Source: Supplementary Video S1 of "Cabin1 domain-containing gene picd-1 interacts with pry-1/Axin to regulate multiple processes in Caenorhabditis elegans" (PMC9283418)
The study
The authors work with C. elegans carrying mutations in pry-1, which encodes the worm Axin homolog (a signalling scaffold protein), and in picd-1, which encodes a protein with a Cabin1-like domain. They compare single and double mutants for development of the reproductive system, growth, fertility, stress response and lifespan.

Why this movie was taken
It is part of the first description of the double mutant's visible appearance. One live worm crawls freely on what looks like an agar surface, in a single greyscale transmitted-light view with no fluorescent marker. The supplement gives the genotype as pry-1(mu38); picd-1(bh40), but the main text cites the video beside pry-1(gk3681); picd-1(gk3701), so the exact alleles are unsure. The worm is probably an adult, but its stage is not stated. The wavy grooves are probably tracks. No time interval, clock or scale is given; 314 frames.

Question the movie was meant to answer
What does the outer body shape of a double mutant, including the vulval region, look like as the live animal moves?

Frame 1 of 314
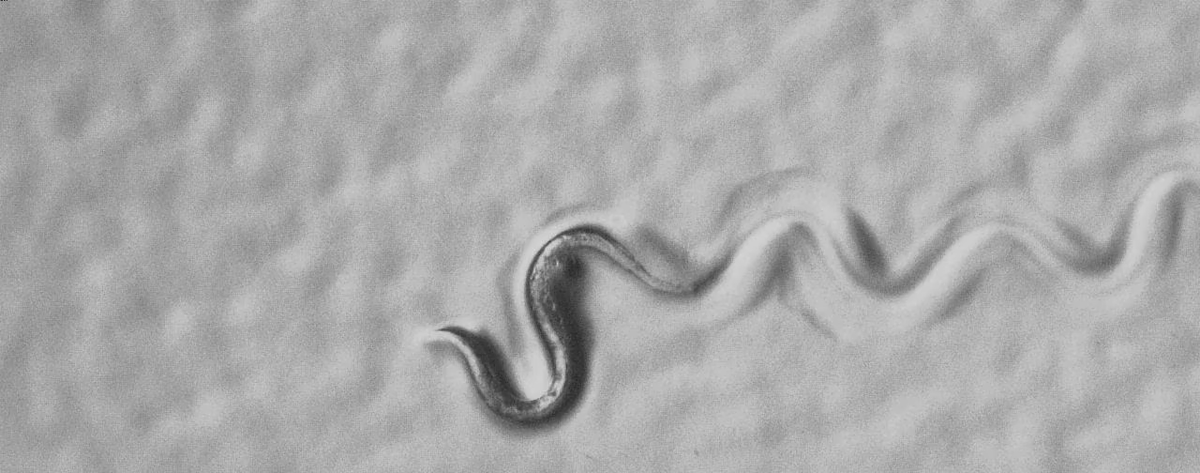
This is a single *C. elegans* lacking normal function of two genes. PRY-1, the worm's Axin, normally scaffolds the complex that restrains the β-catenin BAR-1; in other work, its loss overactivates Wnt signalling and disturbs vulval precursor fates, sometimes giving extra or protruding vulval tissue. PICD-1, with its Cabin1-like domain, is tested here for whether its loss adds to such defects. The readout is the outer body: a flexible cuticle over epidermis, kept taut by internal pressure and bent by longitudinal body-wall muscles. Motor neurons contract these muscles on one side while relaxing the opposite side, and the travelling bends push against the agar groove to drive crawling.

The worm is now held in deep, alternating bends, so its neuromuscular system can generate a strong crawling posture. The wavy groove continues from one tapered end while the agar beyond the other looks unmarked, so the animal probably arrived by forward crawling with its tail toward the groove, though one frame cannot exclude a reversal. Granular contents, probably intestine and gonad, fill the mid-body. The vulva should lie mid-ventrally, but I cannot identify it or a definite protrusion yet; shadowing along one flank obscures the true outline.

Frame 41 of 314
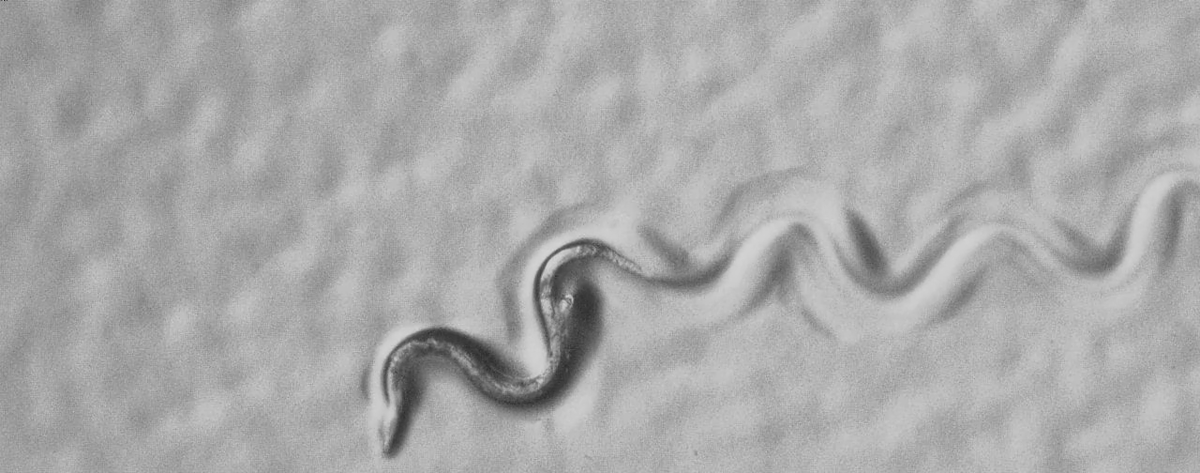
The worm is crawling forward, which supports the head-first direction inferred earlier. The head reaches into unmarked agar, briefly straightens after a first dip, then bends strongly and lays down a new curve, while the body feeds through older bends that stay nearly fixed on the agar. Head and neck muscles are therefore probably setting each turn, with motor neurons passing the bend tailward so the groove turns contraction into thrust. These two mutations have not abolished coordinated propulsion in this animal.

The more informative change is a small, refractile bump that clears the shadowed flank on the inside of the rear bend, distinct by about frame 27. It advances with the body, so it is part of the animal rather than the agar, and it shows a rounded base capped by a ring-like tip. The recording's supplementary title names a protruding vulva, and this single bump is the only candidate. It lies roughly two-thirds of the way from head to tail, farther back than a normal mid-body vulva, so a displaced vulva or an ectopic pseudovulva (extra vulva-like tissue) is also worth considering. Its exposure probably reflects a changed angle or shadow, not growth; a fold compressed by the bend remains possible.

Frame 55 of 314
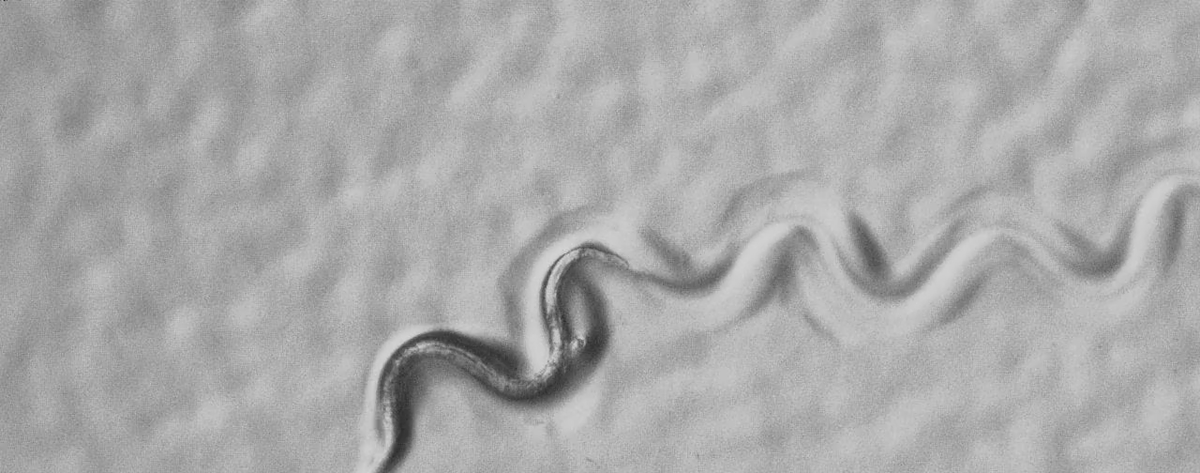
The flank bump is now better explained as a real outgrowth of the body wall than as a crease. As the worm slides forward, the bump leaves the inner side of the rear bend and rides onto the straighter stretch leading into the next, opposite bend. A compression fold should flatten as the ventral and dorsal muscles exchange contraction, but this bump keeps its size and rounded tip and seems joined to the flank by a narrower base. That behaviour fits the protruding vulva named in the recording's title. The vulval opening is not resolved, and the bump sits farther back than a normal vulva, so the frames alone do not exclude a pseudovulva from vulval precursors misdirected by excess Wnt signalling.

Propulsion remains coordinated: the head swings towards the opposite side, starting another bend as it leaves the field, while the trunk and thin tail follow through nearly stationary curves. The outgrowth therefore does not visibly stall crawling.

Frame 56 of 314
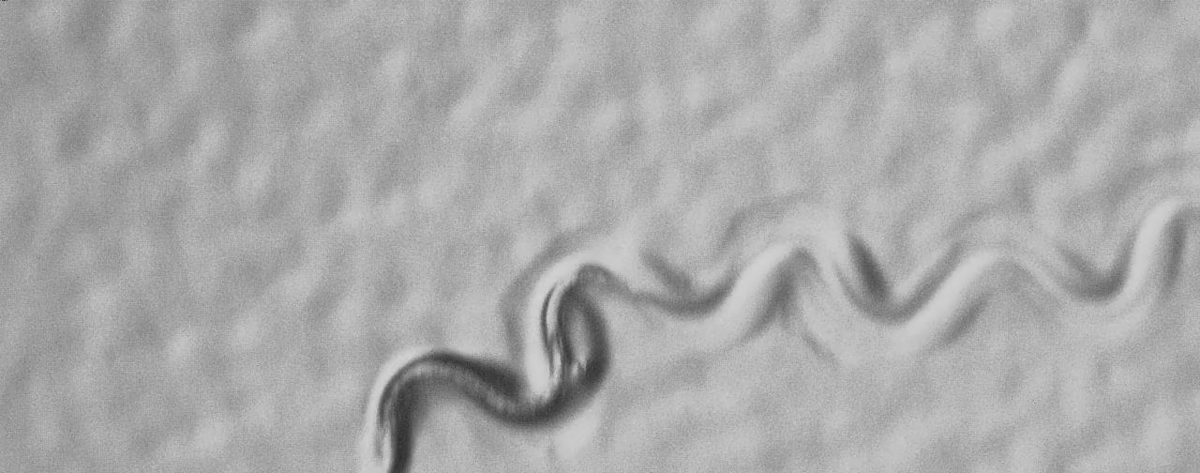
The worm shows no resolvable change in posture between these two neighbouring frames. Its trunk bends and the old groove shift together, so the animal is being carried with the agar rather than thrusting sideways. This is probably a stage or plate movement, and the streaking it causes makes the tail and the granular contents look as if they fade.

The outgrowth keeps its place on the flank, on the stretch between the rear bend and the next one forward. That fits tissue anchored in the body wall, but its apparent splitting into streaks is motion blur, not a second protrusion, rupture or extruded material. With the tip and narrow base now smeared, this frame adds nothing to the choice between a protruding vulva and a more posterior pseudovulva. The head is still outside the field, so whether its steering has changed cannot be judged here.

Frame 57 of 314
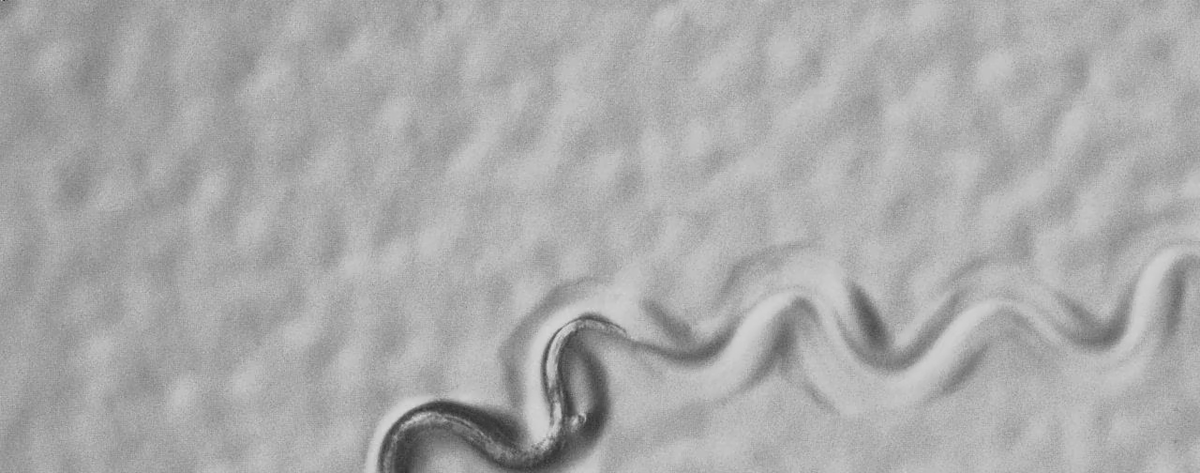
The worm is essentially in the posture it held one frame ago. Body and groove have again shifted together, so this is further displacement of the agar, not a muscle-driven stroke, and the sharper image supports the earlier reading of motion blur.

The outgrowth is again a single, compact, refractile knob on the same flank, with no leaked contents visible, so the body wall probably remains intact and under pressure. Its rounded form on a nearly straight stretch again favours bulging tissue over a compression crease.

The tail now resolves as a smooth taper around the rear bend. More of the visible body lies ahead of the knob than behind it, even with the head out of view, which places the knob clearly behind mid-body. That alone does not make it a pseudovulva: in other *pry-1(mu38)* animals ectopic induction falls mainly on P3.p, the most anterior vulval precursor (31%), and less often on the posterior P8.p (10%) (PMC9210326). A protruding vulva, displaced tailward or seen in a worm with a short posterior body, remains the better reading.

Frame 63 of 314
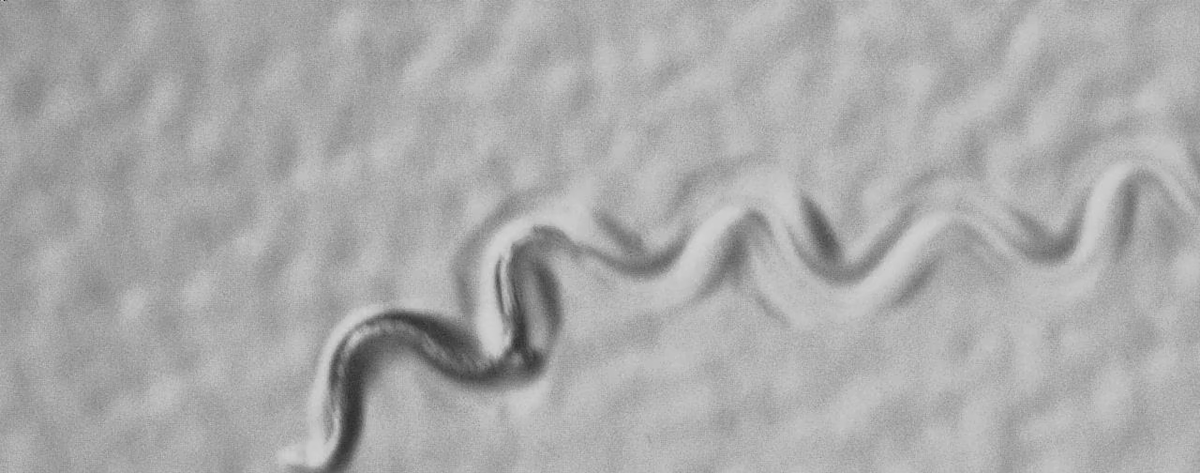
The worm is creeping forward while the agar carrying it is displaced. Measured against the groove, the knob has slipped a short way toward the next bend, so some of the movement is still muscle-driven thrust, though the larger shift, late in the interval, is shared by body and track.

The knob is now entering the outer side of that bend, where the body wall should be stretched rather than squeezed. It remains as a projection there, after first appearing on the inside of the rear bend, which further weakens a compression fold and favours permanently bulging tissue. Its darker, less distinct form comes with streaking in the latest frame, so it does not show shrinkage or rupture.

More of the front half of the animal has come into view, with the head blurred at the edge of the field. The body ahead of the knob is clearly longer than that behind it, strengthening its post-mid-body position. No vulval opening is resolved and no second outgrowth is seen; in this field a single prominent bump is scored as a protruding vulva and several as multivulva (PMC9210326).

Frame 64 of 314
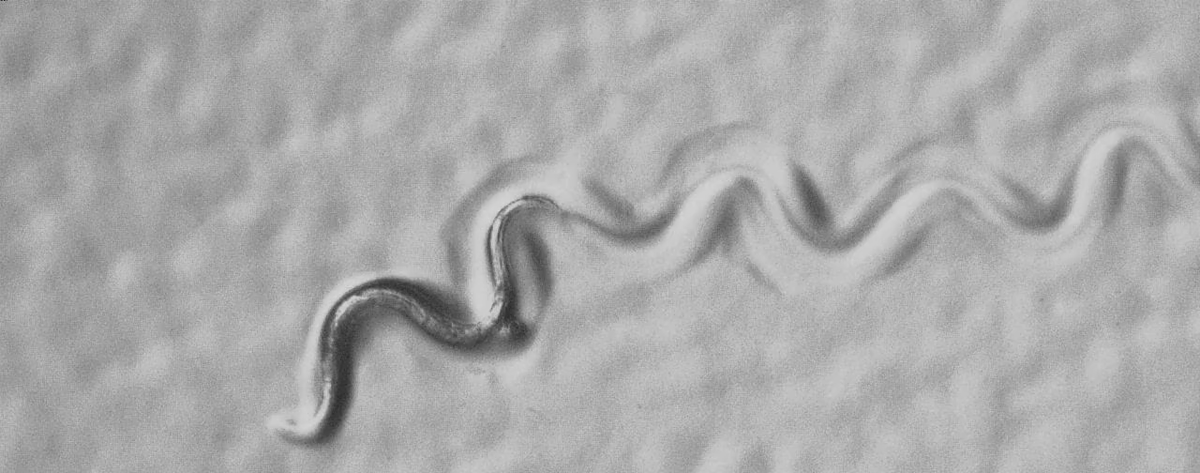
The worm holds its posture over this single frame: trunk, knob and groove shift together, so the agar has been moved again and no new thrust can be separated from that displacement. The shift does bring the front end back into view, hooked away from the body bend behind it. Head and neck muscles are therefore probably shaping the next turn, and steering appears intact.

With less blur, the knob persists as a dark, compact projection on the outer side of its bend, joined to the flank by a short base with refractile texture. Its darkening in the last note was therefore not just blur; shading on this flank is likely, and no leaked contents are visible. With nearly the whole animal in view, the knob lies roughly two-thirds of the way from head to tail. This is unusually far back for a vulva, perhaps because the part of the body behind it is short and thin, but position alone cannot say whether the tissue is the main vulva pushed outward or an ectopic one.

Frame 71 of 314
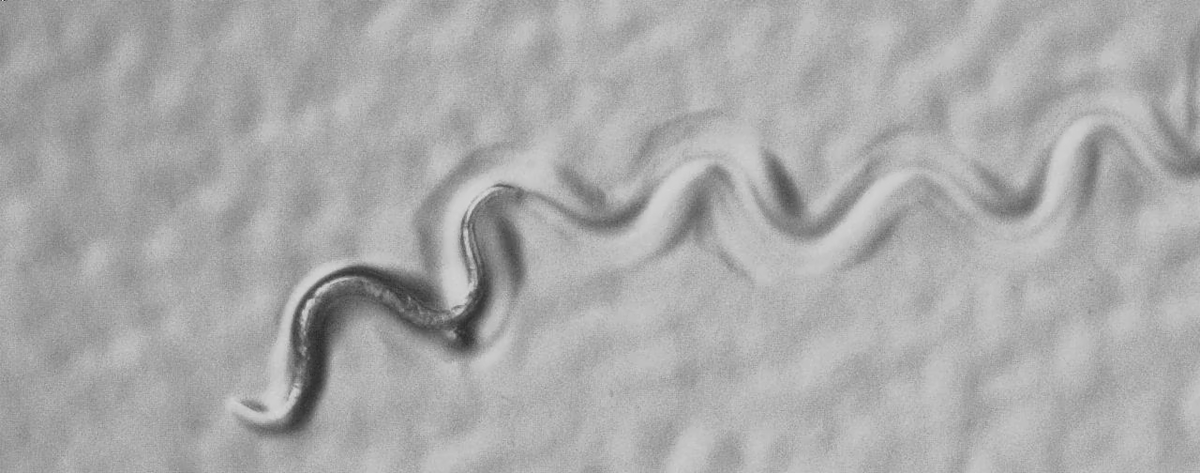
The worm is crawling forward by its own muscle thrust: the agar stays almost still for most of this interval while the body slides through its bends, and only the last step adds a shift shared with the groove. The head extends its hook a little further into unmarked agar as the trunk follows, so front-end steering and the posterior wave still work together.

This slow advance carries the knob onto the outer crest of its bend, where it now points almost directly away from the body. The flank here should be most stretched, so a compression crease should be least likely to persist; the knob instead stays compact on its short, refractile base, which strengthens the case for a permanent outgrowth. If it is the protruding vulva, this flank is ventral, and dorsal muscles are probably contracting here while ventral ones relax. The knob's changing outline probably reflects rotation around the bend, not growth. No vulval opening is resolved.

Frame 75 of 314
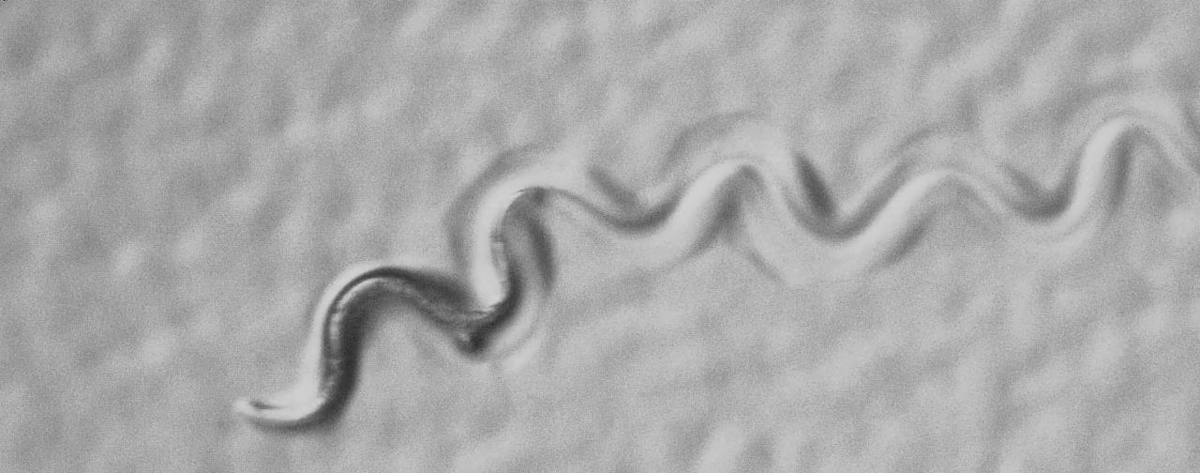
The worm keeps crawling forward while its head changes posture: the hooked front end opens out and reaches, nearly straight, into unmarked agar. Neck muscles on the inside of that curve are probably relaxing, but whether a turn to the opposite side follows cannot yet be told. The trunk and tail slide through the same bends, so thrust is steady; the last, larger shift moves body and groove together and is agar displacement.

The knob has now been carried over the crest and sits just ahead of the sharpest part of its bend, leaving the most stretched stretch of flank. It has stayed the same compact projection, with the refractile patch at its base visible until the last frame blurs it. Inside of one bend, straight stretch and outside of the next have thus all failed to flatten it, as expected of permanent tissue such as a protruding vulva rather than a cuticle fold, although no vulval opening is resolved.

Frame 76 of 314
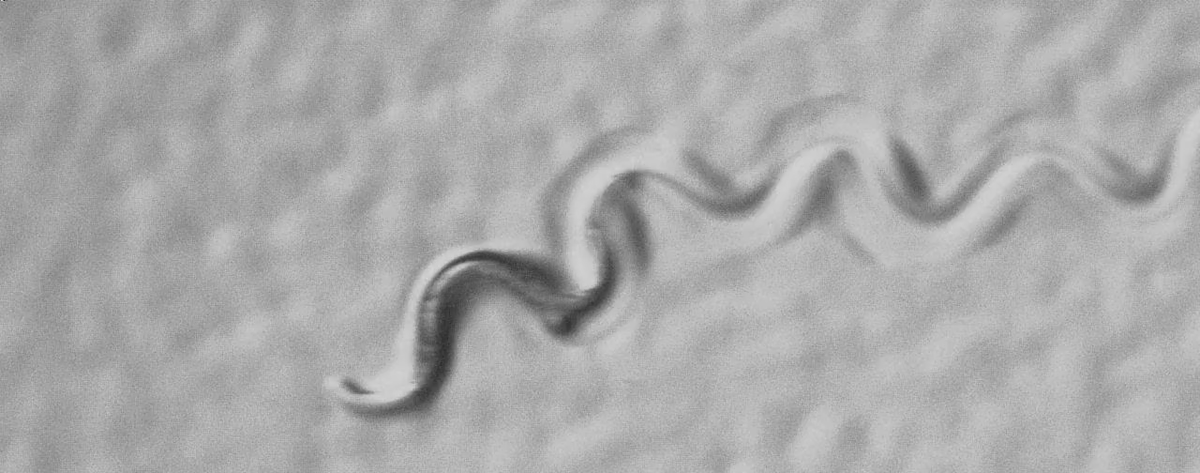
The worm holds essentially the same crawling posture over this single step. Trunk, tail, knob and groove are displaced together, so the agar has been moved again and no fresh muscle stroke can be separated from that shift. The nose may tilt slightly away from the line of the neck, which could be the first sign of head muscles starting the next bend, but the difference is close to the blur and needs later frames to confirm it.

The knob remains a single dark, compact projection just ahead of the sharpest part of its bend. Its refractile base is softer here but still distinguishable, and no material trails from it. The body wall therefore shows no sign of rupture. Because the bend has hardly changed, this frame is not a new test of the outgrowth's stiffness, and it does not separate a protruding vulva from a posterior pseudovulva.

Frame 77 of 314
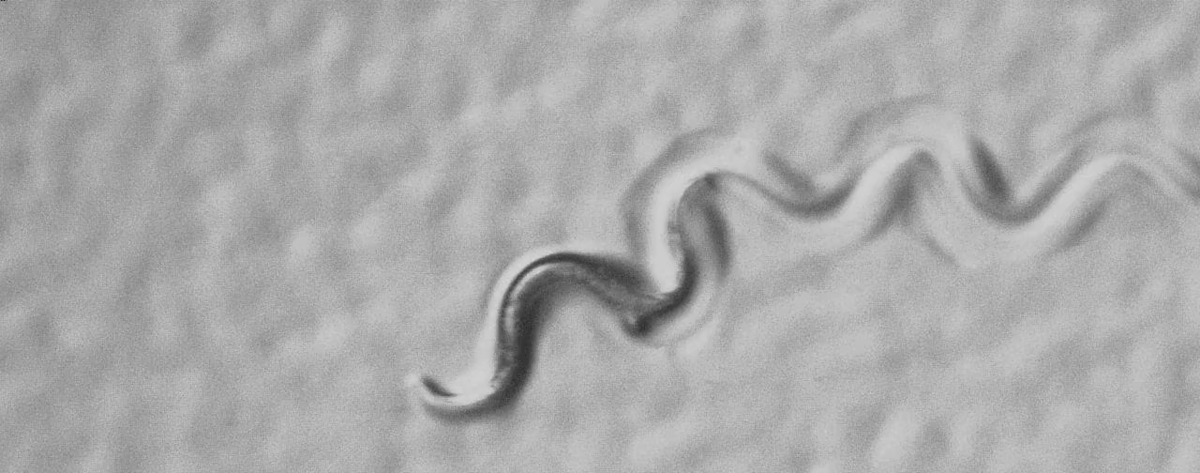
The worm's head keeps curling in the direction hinted at one frame ago: the nose is slightly more hooked, beyond the displacement shared by body and groove. This corrects my earlier suggestion of a "next bend", because the hook tightens the existing front bend rather than reversing it. If the knob is vulva-derived and its flank therefore ventral, dorsal head and neck muscles are probably contracting here. The change is small and could be partly due to sharper focus.

Most of the movement is still agar displacement, but the knob may also have slipped slightly forward relative to the groove, consistent with continued thrust. The outgrowth remains a single compact, dark-tipped projection, and the refractile patch at its front base is crisper again, so its softness in the last frame was blur. Granular contents, probably gut and gonad, stay within the trunk with no visible leakage. No vulval opening resolves, but the form still fits a single protruding vulva.

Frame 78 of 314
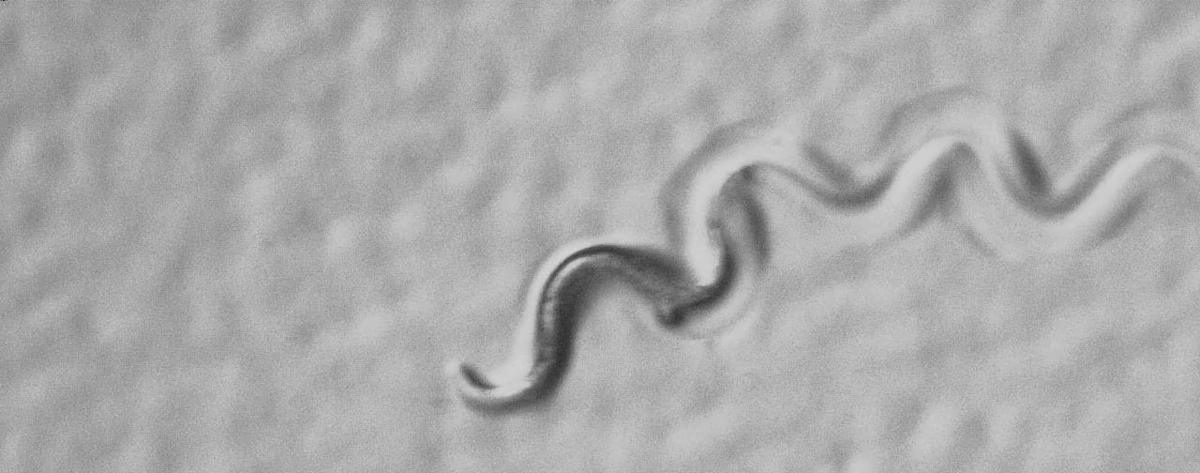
The worm shows no resolvable new stroke over this single step: head hook, trunk bends, knob and old groove are displaced almost as one, so the agar is again being moved under the animal. The hook neither clearly tightens nor opens, which leaves the slight curl of the last note unconfirmed as continued head steering.

The outgrowth stays a compact, dark-tipped projection just ahead of its bend. The refractile patch at its front base has softened again, probably blur, since the knob's outline and the neighbouring flank are otherwise unchanged and no contents leak.

On the opposite flank, along the inner side of the tail-ward limb, a small textured step is visible in both frames. It is probably compressed cuticle or the groove edge; it is much fainter than the knob and is not convincing as a second outgrowth. The choice between protruding vulva and pseudovulva does not advance.

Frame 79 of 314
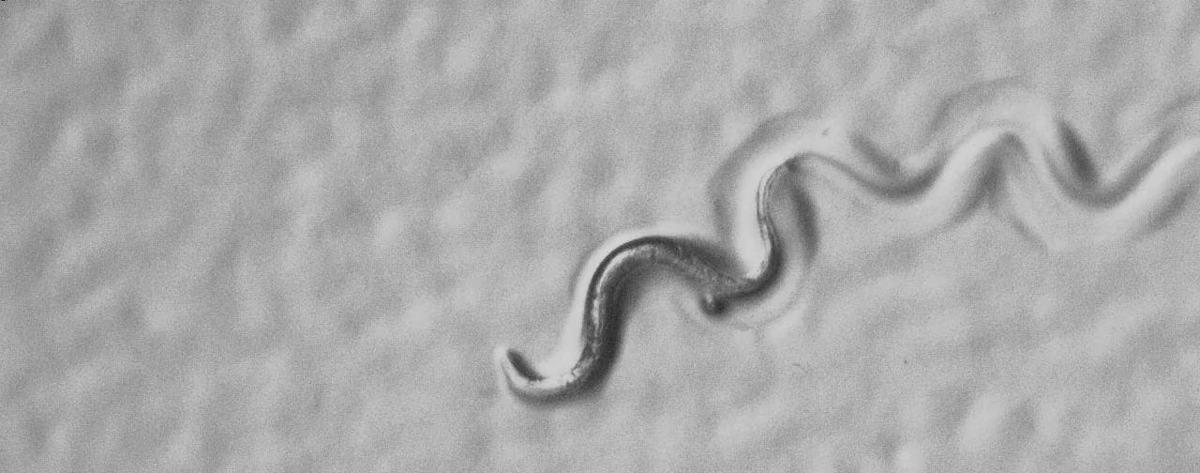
The worm shows no clear new stroke: head hook, trunk bends, knob and groove shift almost together, so the agar is again being moved. Any forward slip along the groove is too small to separate from the blur of the previous frame.

The sharper image helps with anatomy. The tail-ward limb resolves into a slender body with fine lines along its inner edge, and the step I noted there shrinks to a slight notch, so it was mostly blur at the cuticle or groove edge, not a second outgrowth. The knob is a single rounded projection, and the refractile patch at its front base is crisp again. Granular contents, probably gut and gonad, fill the trunk up to about this level, and the body narrows behind it. With the tail taper clearer, the knob lies about two-thirds of the way from head to tail. One prominent bump with no others along the visible flank fits a protruding vulva set unusually far back, although no vulval opening resolves to prove it.

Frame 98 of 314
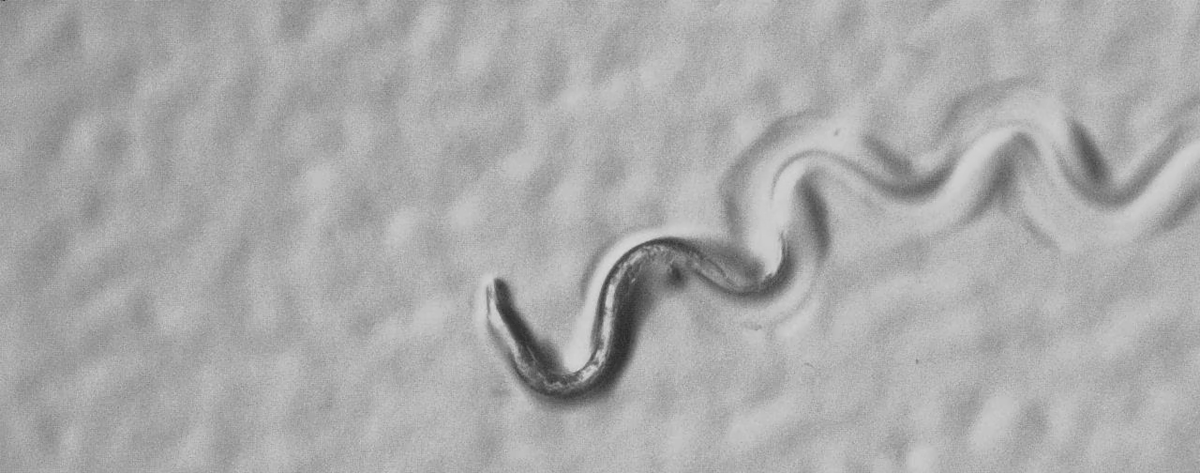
The worm first thrusts forward, then nearly stalls while its head keeps probing. During the advance the front hook opens into a long, straight reach over unmarked agar, and the trunk and tail slide on, vacating groove behind them. The nose then tips toward the knob-bearing flank, but by the end swings back while the trunk hardly moves. Head muscles are therefore probably testing a turn without committing the body to it, as expected of exploratory steering. The brief slowing is not evidence of a motor defect.

The knob travels from its outer bend across the straighter stretch to the inner side of the next bend. It survives this renewed change from stretch to compression as a compact projection, supporting permanent tissue. Its seemingly detached, dark tip probably reflects shadow hiding the base, since it moves with the trunk. It remains about two-thirds of the way to the tail, and no vulval opening resolves; a protruding vulva is still the simplest reading.

